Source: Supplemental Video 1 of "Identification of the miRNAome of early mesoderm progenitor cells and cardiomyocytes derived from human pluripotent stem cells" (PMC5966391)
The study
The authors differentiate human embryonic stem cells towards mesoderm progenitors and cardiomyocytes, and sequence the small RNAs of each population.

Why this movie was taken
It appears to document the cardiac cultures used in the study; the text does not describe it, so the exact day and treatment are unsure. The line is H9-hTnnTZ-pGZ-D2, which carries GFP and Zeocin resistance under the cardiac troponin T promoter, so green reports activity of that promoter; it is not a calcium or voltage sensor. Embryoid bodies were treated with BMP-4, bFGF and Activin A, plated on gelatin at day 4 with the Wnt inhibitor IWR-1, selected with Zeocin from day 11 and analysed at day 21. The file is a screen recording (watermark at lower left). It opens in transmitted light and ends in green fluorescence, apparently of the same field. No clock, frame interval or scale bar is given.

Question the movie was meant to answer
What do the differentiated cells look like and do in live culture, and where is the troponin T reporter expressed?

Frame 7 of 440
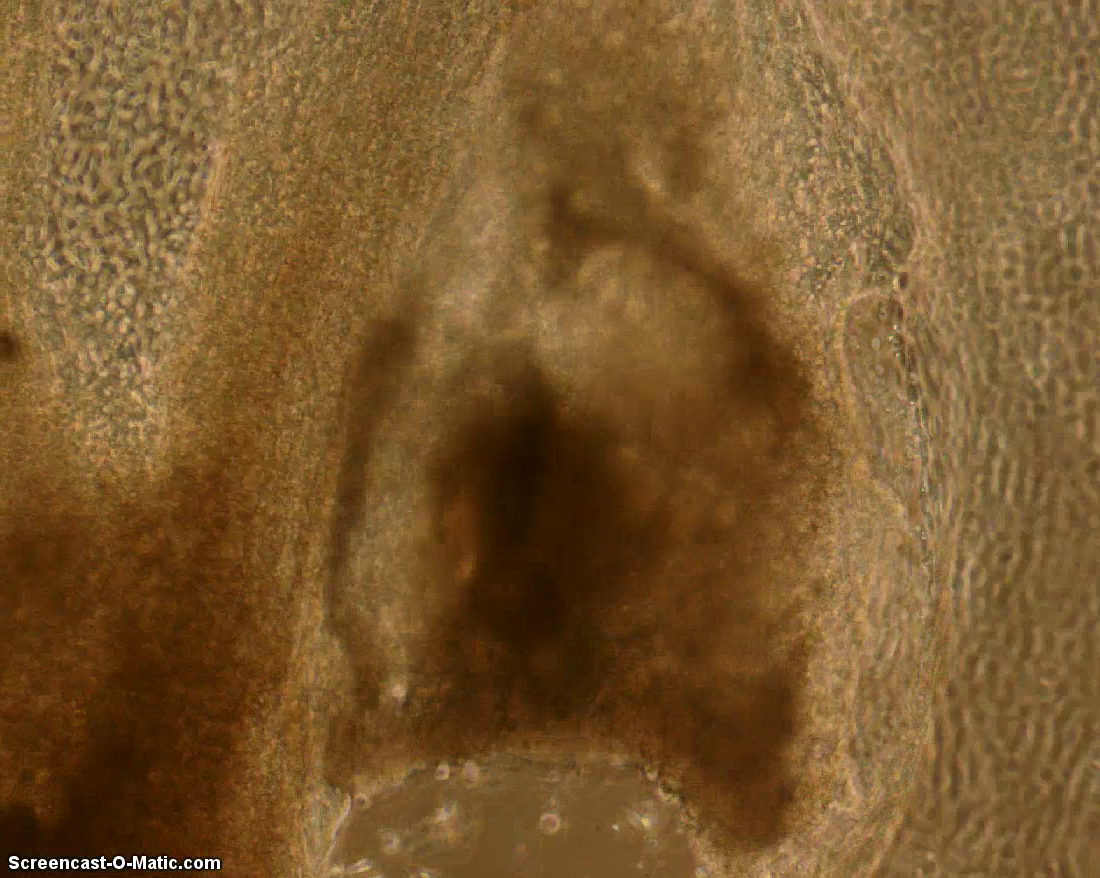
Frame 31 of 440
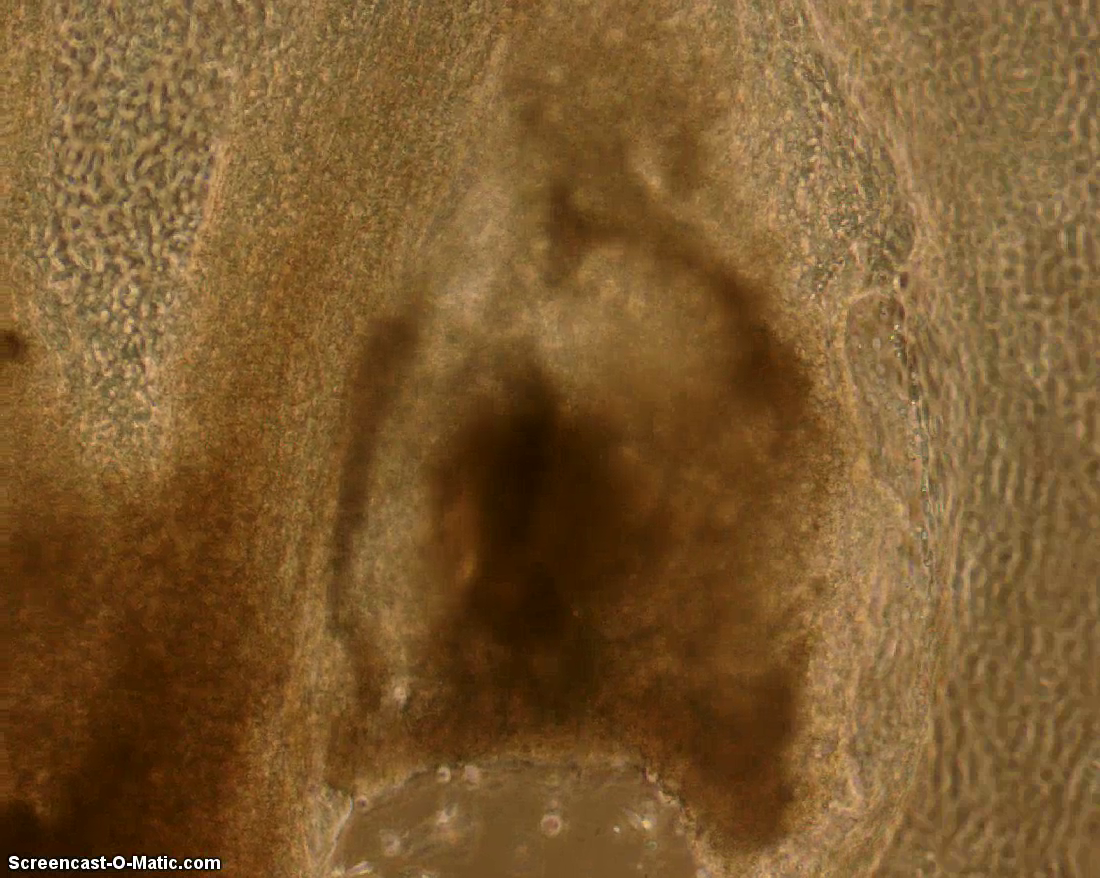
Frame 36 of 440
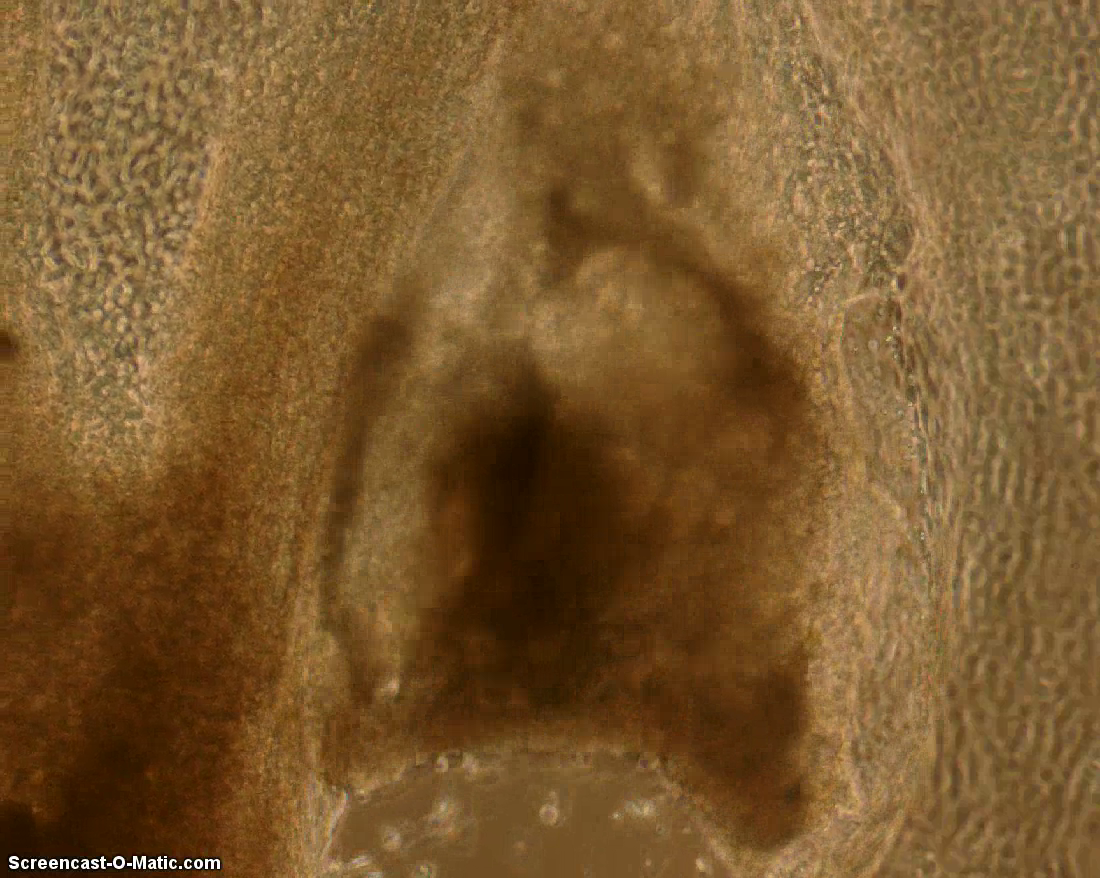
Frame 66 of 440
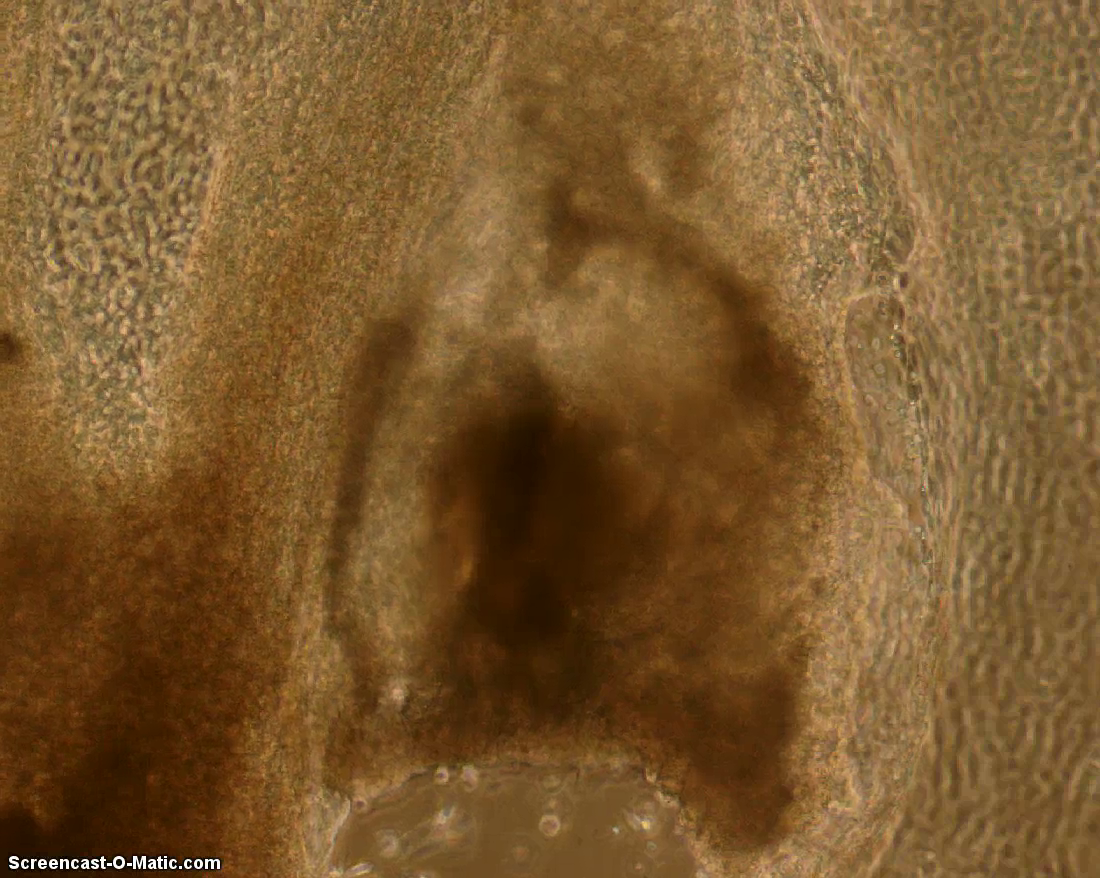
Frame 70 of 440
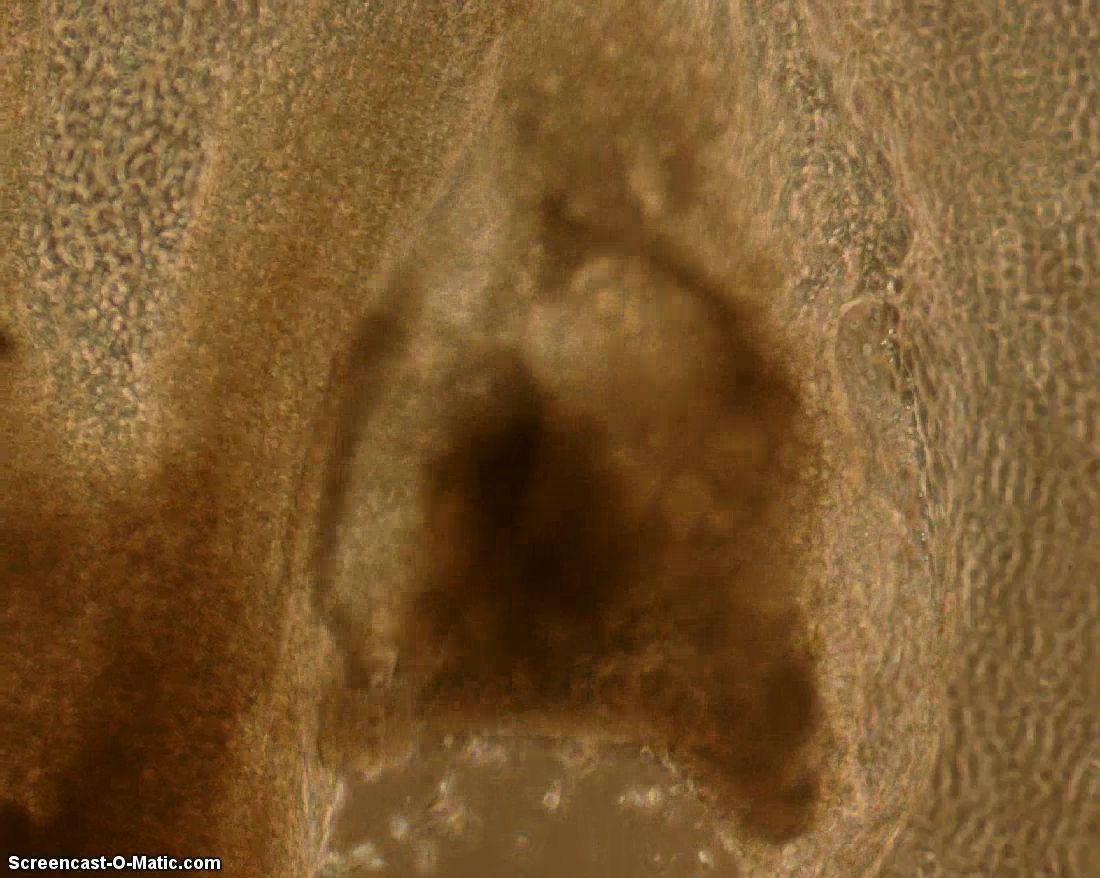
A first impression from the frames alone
The tissue with the faster rhythm shows no detectable troponin T reporter. Frames: this tissue swings repeatedly with a fast rise and slower fall, yet at frame 184 and later it is dark while the main mass is bright. The sideways pushes continue during fluorescence. Inference: the motor may be reporter-positive muscle outside the field, cardiomyocytes with a silenced or weak reporter, pacemaker-like cells with low promoter activity, or signal absorbed in or hidden by dense tissue. If reporter-silent muscle survived in a Zeocin-treated culture, small-RNA samples defined by this selection could miss or mix populations. Treatment of this dish is unknown.

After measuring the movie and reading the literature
A hidden faster beat moves unlit tissue
In a dish of human stem-cell heart muscle, unlit tissue beside a glowing beating mass swings to a second, faster beat, but the way it moves fits being pushed from the edge of the picture, so it is not shown to be heart muscle lacking the glow.

The test that would settle the question, a wider field or a muscle stain, cannot be run on this movie. What moves the unlit tissue, and whether that motor carries the reporter, are therefore untested.

The observation itself holds. The bright troponin T reporter mass beats every 34.6 frames (5 beats). Tissue on its left is pushed rightwards every 28.4 frames (6 pushes). They are not locked: the phase slides steadily, and a 28-frame period explains 86% of left-tissue motion with main beats masked. A still patch at far right excludes stage shake. In green light 6 pushes on the left wall of the mass continue at the same rate ratio, one of them insecure.

The left tissue shows almost no recorded green: 0.00-0.01 of 255 against 50-54. Equally dark parts of the main mass are bright in 5 of 5 darkness bins, so density alone is a poor explanation. But black is clipped, so weak reporter would be lost.

It does not follow that this tissue is the motor. In the two lowest rows, displacement was greatest at the left border in 6 of 6 pushes. Its 1.6-2.8% compression there is like the 1.6-3.6% that the same tissue shows, in rows y=220 and 280, when the green mass moves it, while the green mass itself shortens 13-14.5%. A push from a body at or beyond the lower-left edge explains this; a nearly black body enters that corner. Counts against: the edge maximum appears in only 3 of 6 pushes at y=280 and in 0 of 6 higher up, a second compressed band lies inside the field, and the passive comparison reverses in the lowest row in 4 of 5 main beats. I give an edge or off-field motor 65%, muscle within the visible tissue 17%, and the corner body 12%.

The paper only lists the video. Its Supplemental Fig 1 gives contraction from day 8, Zeocin from day 11, and 91.2% GFP-positive cells with a small low-GFP peak. The two other PDFs gave no match. The dish's day and treatment are unknown, so nothing follows for the small-RNA samples.

The nearest paper opened, PMC3123623, already shows independent rhythms and fibroblast bridging; mechanical coupling of spheroids and low-troponin-I pacemaker clusters are also known. What is left is one further example, in one field. A green beating body just outside the lower left would close it; a dark one would make it worth pursuing.

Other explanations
1. Reporter-silent or weak-reporter cardiomyocytes within the visible left tissue: about 17%. For: muscle-like fast rise and slower fall; distributed compression and the inner band; peak displacement inside the field in upper rows (0 of 6 leftmost at y=220 and above). Against: edge maximum in 6 of 6 pushes in the lowest rows; strain no larger than the same tissue shows when passively moved; no opposing movement on the right. Not excluded.
2. Motor in the nearly black lower-left corner inside the frame, with no visible GFP: about 12%. For: displacement rises towards it; very dark body. Against: only its rim is in view and the watermark covers part, so its motion is unmeasured.
3. GFP present but absorbed by dense tissue: about 4%. Against: equally dark main-mass pixels are bright in 5 of 5 bins; assumes similar depth and pigment.
4. Artefact (shake, dropped or repeated frames, focus): under 2%. Against: still far-right patch, opposite directions of R1 and R2, sliding phase. Repeated frames do blur timings by 1-3 frames.
Weak GFP below the clipped black level overlaps 1 and 2 and cannot be ruled out.

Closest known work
Nearest: PMC3123623 (opened, passages): isolated cardiomyocytes beat at independent rhythms and a bridging fibroblast synchronises them, with lapses. Same: independent rhythms near non-muscle cells. Differs: single cells on a chip, no reporter. Left as new: only the instance, two unlocked rhythms crossing a reporter-dark tissue in this line.
PMC8313529 (opened, passages): human iPSC cardiac spheroids can synchronise through a purely mechanical link. Same: mechanical link between beating bodies. Differs: here no locking over about five beats.
PMC5644063 (opened, passages): human iPSC pacemaker clusters beat with low cardiac troponin I. Differs: troponin I, not a TNNT2 reporter; it only makes rival 1 plausible.
PMC7002699 (opened, no matching passage): TNNT2/ACTC promoter reporters. PMC8178324 (abstract only): synchronised intervals in cardiomyocyte clusters.
Searches for beating reporter-negative areas, or for this line by name, returned no match in the titles and openings shown.

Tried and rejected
Stage shake: rejected by the still far-right patch. Absorption of green: unlikely by matched darkness. Faint green patch at x 96-127, y 480-495 (max 1.2): block-shaped, treated as codec or debris, not proved. Third rhythm: 8 small downward twitches (frames 21 to 179) fit a 22.5-frame period within 1 frame, but with R1 and R2 masked the search gives p=0.1 against shuffled blocks, and the 179 event is inside an R1 recovery: not claimed. Small leftward dips near 23, 51, 79, 107, about 9 frames before R2 pushes: seen, not explained. Irregular beats at 343, 358, 424: next to the green drop at 355, so no arrhythmia claimed. Upstroke wave test: uninformative. Correction to my first version: strains are in %, not % per px, the 2% GFP limit is withdrawn because black is clipped, and the off-field probability is lowered from 75% to 65% after the per-push count.

